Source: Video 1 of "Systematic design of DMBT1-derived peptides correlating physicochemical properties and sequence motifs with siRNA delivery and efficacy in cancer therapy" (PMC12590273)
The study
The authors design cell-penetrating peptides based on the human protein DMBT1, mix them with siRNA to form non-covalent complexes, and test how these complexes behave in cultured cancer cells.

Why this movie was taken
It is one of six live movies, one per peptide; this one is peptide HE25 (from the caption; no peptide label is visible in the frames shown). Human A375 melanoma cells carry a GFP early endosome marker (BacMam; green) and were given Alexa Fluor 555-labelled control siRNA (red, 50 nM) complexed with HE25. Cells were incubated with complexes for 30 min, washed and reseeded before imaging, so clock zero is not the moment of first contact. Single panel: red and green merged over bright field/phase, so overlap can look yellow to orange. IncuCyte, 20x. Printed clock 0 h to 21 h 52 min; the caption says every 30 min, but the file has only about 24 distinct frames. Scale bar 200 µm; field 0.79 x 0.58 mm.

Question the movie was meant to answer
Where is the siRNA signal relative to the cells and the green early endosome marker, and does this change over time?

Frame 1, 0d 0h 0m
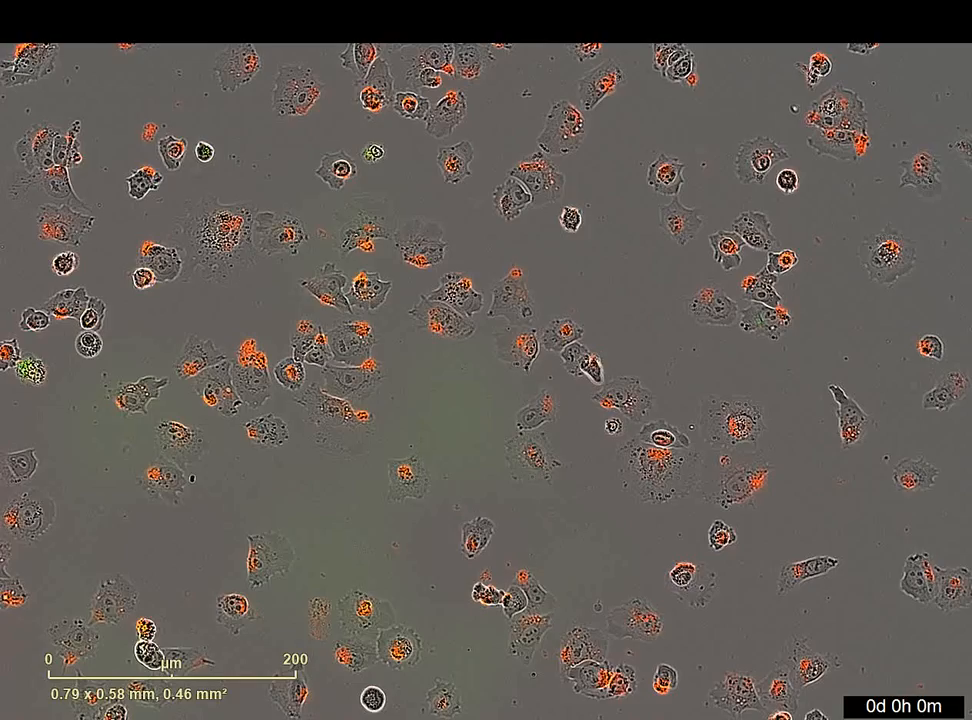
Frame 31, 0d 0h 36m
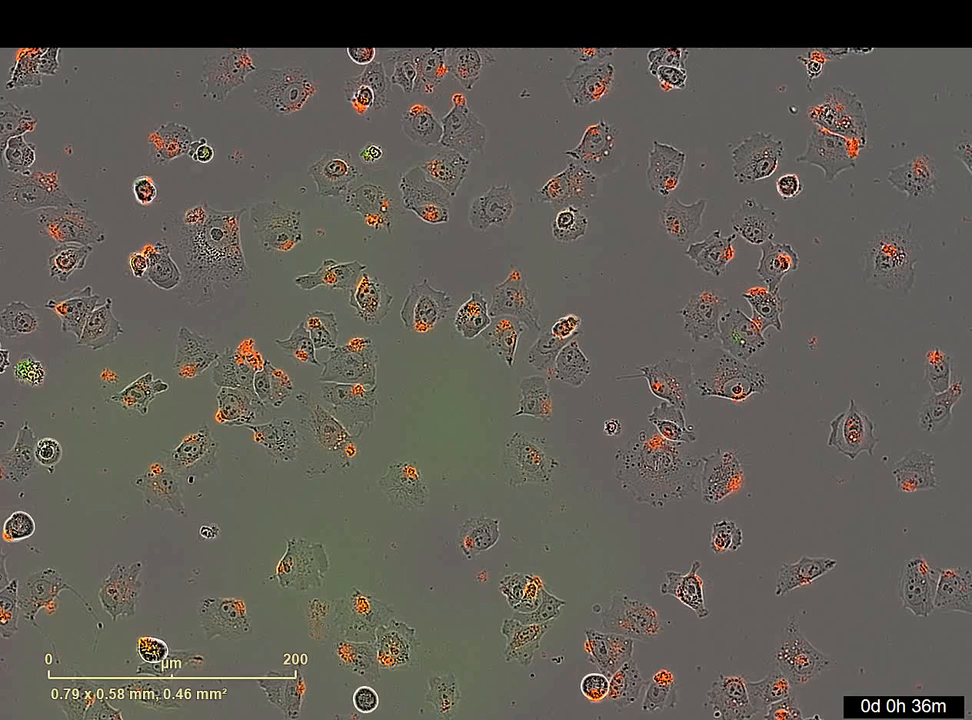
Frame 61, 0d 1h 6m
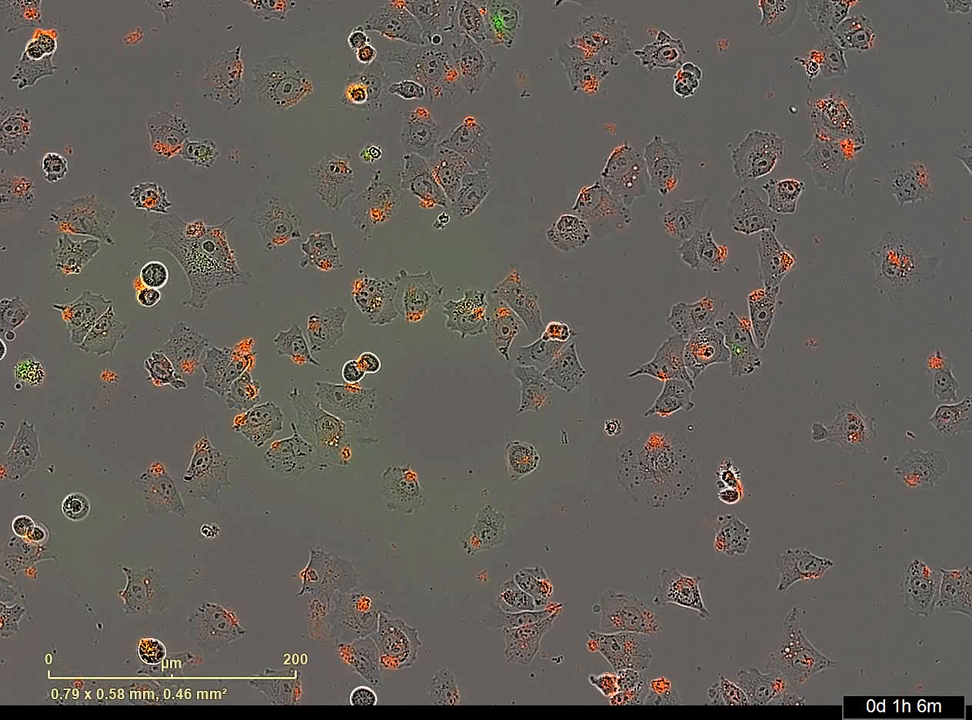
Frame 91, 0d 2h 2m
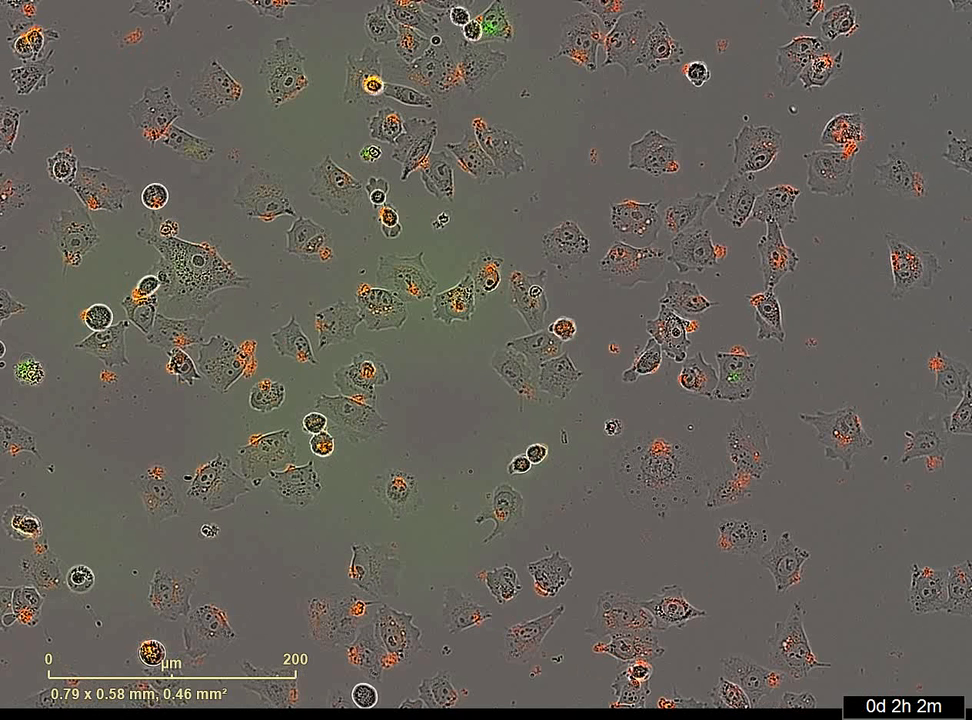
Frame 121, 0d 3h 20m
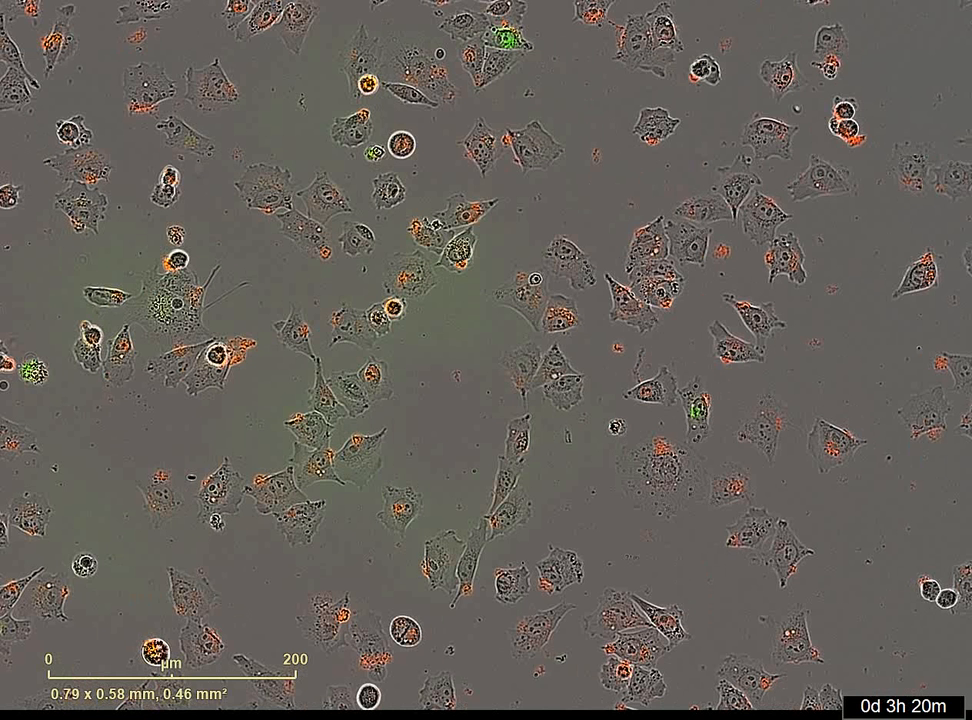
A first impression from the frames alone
SiRNA signal falls in at least two phases: a fast early loss, then a long-lived remainder. Seen: the notes put displayed signal at about half by 3 h 20 min, a quarter to a third by 10 h 51 min and a fifth by 21 h 52 min. Inference: one exponential that halves in 3 h 20 min would leave about a tenth by 10 h 51 min and about one percent at the end, so the label seems to have a labile and a persistent part. Division cannot lower a field total. The labile part could be loosely bound surface complex, siRNA released from the non-covalent HE25 complex, or cargo degraded or exported early. The persistent part could be lysosomal or substrate-stuck aggregate. Off-cell deposits faded unequally, so uniform bleaching is not the whole cause. Early cell spreading, focus change and display scaling could mimic part of it.

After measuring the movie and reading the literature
HE25 siRNA signal falls fast, then slowly
In the one movie of the peptide HE25, the displayed fluorescent siRNA signal drops by about 45% in the first 3 hours and then fades slowly, whereas the signal in four movies of other peptides rises first, but where the lost signal goes was not tested.

The tests that would settle the cause (raw intensity, a bleaching control, a surface quencher, dual-labelled siRNA) cannot be run on this rendered movie. What follows is display intensity, one field per peptide.

After a 30 minute pulse with HE25 complexes, A375 cells carry large orange clumps at one edge or beside the nucleus. The signal then falls at two speeds: 0.56 of its start at 3.3 h, 0.39 at 10.9 h, 0.30 at 21.9 h; a stricter threshold gives 0.46, 0.29 and 0.21, close to the first reader's estimate. It fell by 3.3 h in 21 of 24 tiles. The early log slope is 0.174 per hour (0.133-0.216), the late one 0.034 (0.020-0.050). Two exponentials, half-times about 1 h and 17-27 h, beat one more than tenfold in residual. A stretched decay is not far behind, so two discrete pools are not proven.

Large clumps account for the early change, but general dimming would also shrink thresholded clumps. A few clumps are left on the substrate as cells crawl off, which suits shedding. Whether clumps were outside the cell, and where the signal went, is untested.

At the same 18 clock times, four of four other movies with measurable red rise first and peak at 2 to 5 h. CHP2R then drops at about 0.09 per hour until 5.1 h, so fast-then-slow is not strictly HE25's alone; a fall from time zero is. After 6 h all five movies decline at 0.030-0.039 per hour.

The main evidence against a biological cause is the static debris in the other movies (n = 49). Relative to 0.6-1.1 h it falls to 0.81 by 3.3 h (0.70-0.94) and 0.42 by 6.5 h, with a shared step between 5.1 and 6.5 h; the HE25 field reaches 0.68 and 0.63. Two HE25 static objects fall to 0.67 and 0.23 by 3.3 h. Debris also brightens from the first to the second time point, suggesting focus or settling. Debris is then flat, which argues against bleaching for the slow phase. Offset, green bleed, saturation and codec drift do not explain the HE25 fall.

The paper does not report this in what I opened: Fig. 8 gives Pearson correlation, a 3 h snapshot and 24 h overlap. The nearest paper opened, PMC4482072, saw early-clustered siRNA release from lipoplexes.

Verdict: observation confirmed; labile-plus-persistent reading partly supported, cause open.

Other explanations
(1) Bleaching, focus or display change. For: the static-object results above; debris summed per movie at 3.3 h is 0.72 CHP2R and 0.81 HCRRGD; a common step of 0.72 between 5.1 and 6.5 h. Static objects also rise from the first to the second time point (pooled median 0.62 to 1.04), so focus or settling at time zero is suspect and the early rises elsewhere may be partly optical. Against: debris summed is 1.27 SREP4R and 1.03 HR25 at 3.3 h; four fields rise during the same exposures (uptake could mask bleaching); HE25 falls most before the common step. About 30% as main cause of the early fall. For the slow phase about 20%: pooled debris is flat from 6.5 to 21.9 h (0.42 to 0.52), and one HE25 deposit is flat (898 to 1014), while a second goes from 708 to about zero. (2) Spreading or loss of focus within cells. For: small clumps rise, cell area grows. Against: threshold-free total falls to 0.60. About 15%. (3) Early degradation or export, or quenching change. Untested; opening a quenched complex normally brightens it (established knowledge). About 10%. (4) Remainder only offset or GFP bleed: mostly excluded. The shared late slope may reflect degradation, export, or dilution of signal below threshold as cells divide; not separated.

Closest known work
Nearest opened (in part): PMC4482072, live FRET of dual-labelled siRNA lipoplexes; 302 of 328 release events within 360 min, then degradation; warns a single label cannot separate intact siRNA from free dye. Same: siRNA events cluster early. Differs: lipid carrier, release and integrity, no two-rate total loss in passages read. PMC12590273 (source, opened): colocalisation only. Search abstracts only, not opened: PMC13306191 and PMC11066955 (recycling limits lipid-nanoparticle cargo), PMC9615171 (human-derived peptide for siRNA), PMC4868333 (non-exponential decay in pulse-chase). Left as new: only the measured curve for HE25 and its contrast with four other peptides, one field each; multi-phase loss after a pulse is ordinary (established knowledge).

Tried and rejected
Off-cell field total: dropped, mask covered deposits. First registration gave false large shifts; replaced by a bounded one. Codec drift in frozen segments: about 3% in HE25, up to about 12% in the opening segment of dim CHP2R; too small for the fall. Green bleed and saturation: rejected as main causes. The first reader's claim that unequal deposit fading excludes bleaching as whole cause is weak: one HE25 deposit tracks the field from 0.6 to 3.3 h (2629 to 1732, 0.66, v 0.65), and debris fades in CHP2R and HCRRGD. Six shorter-lived HE25 static candidates had a median of 0.11 at 3.3 h, but several were crossed by moving cells and are unreliable. Dividing HE25 by the static curve was not used: debris differs widely and jumps.

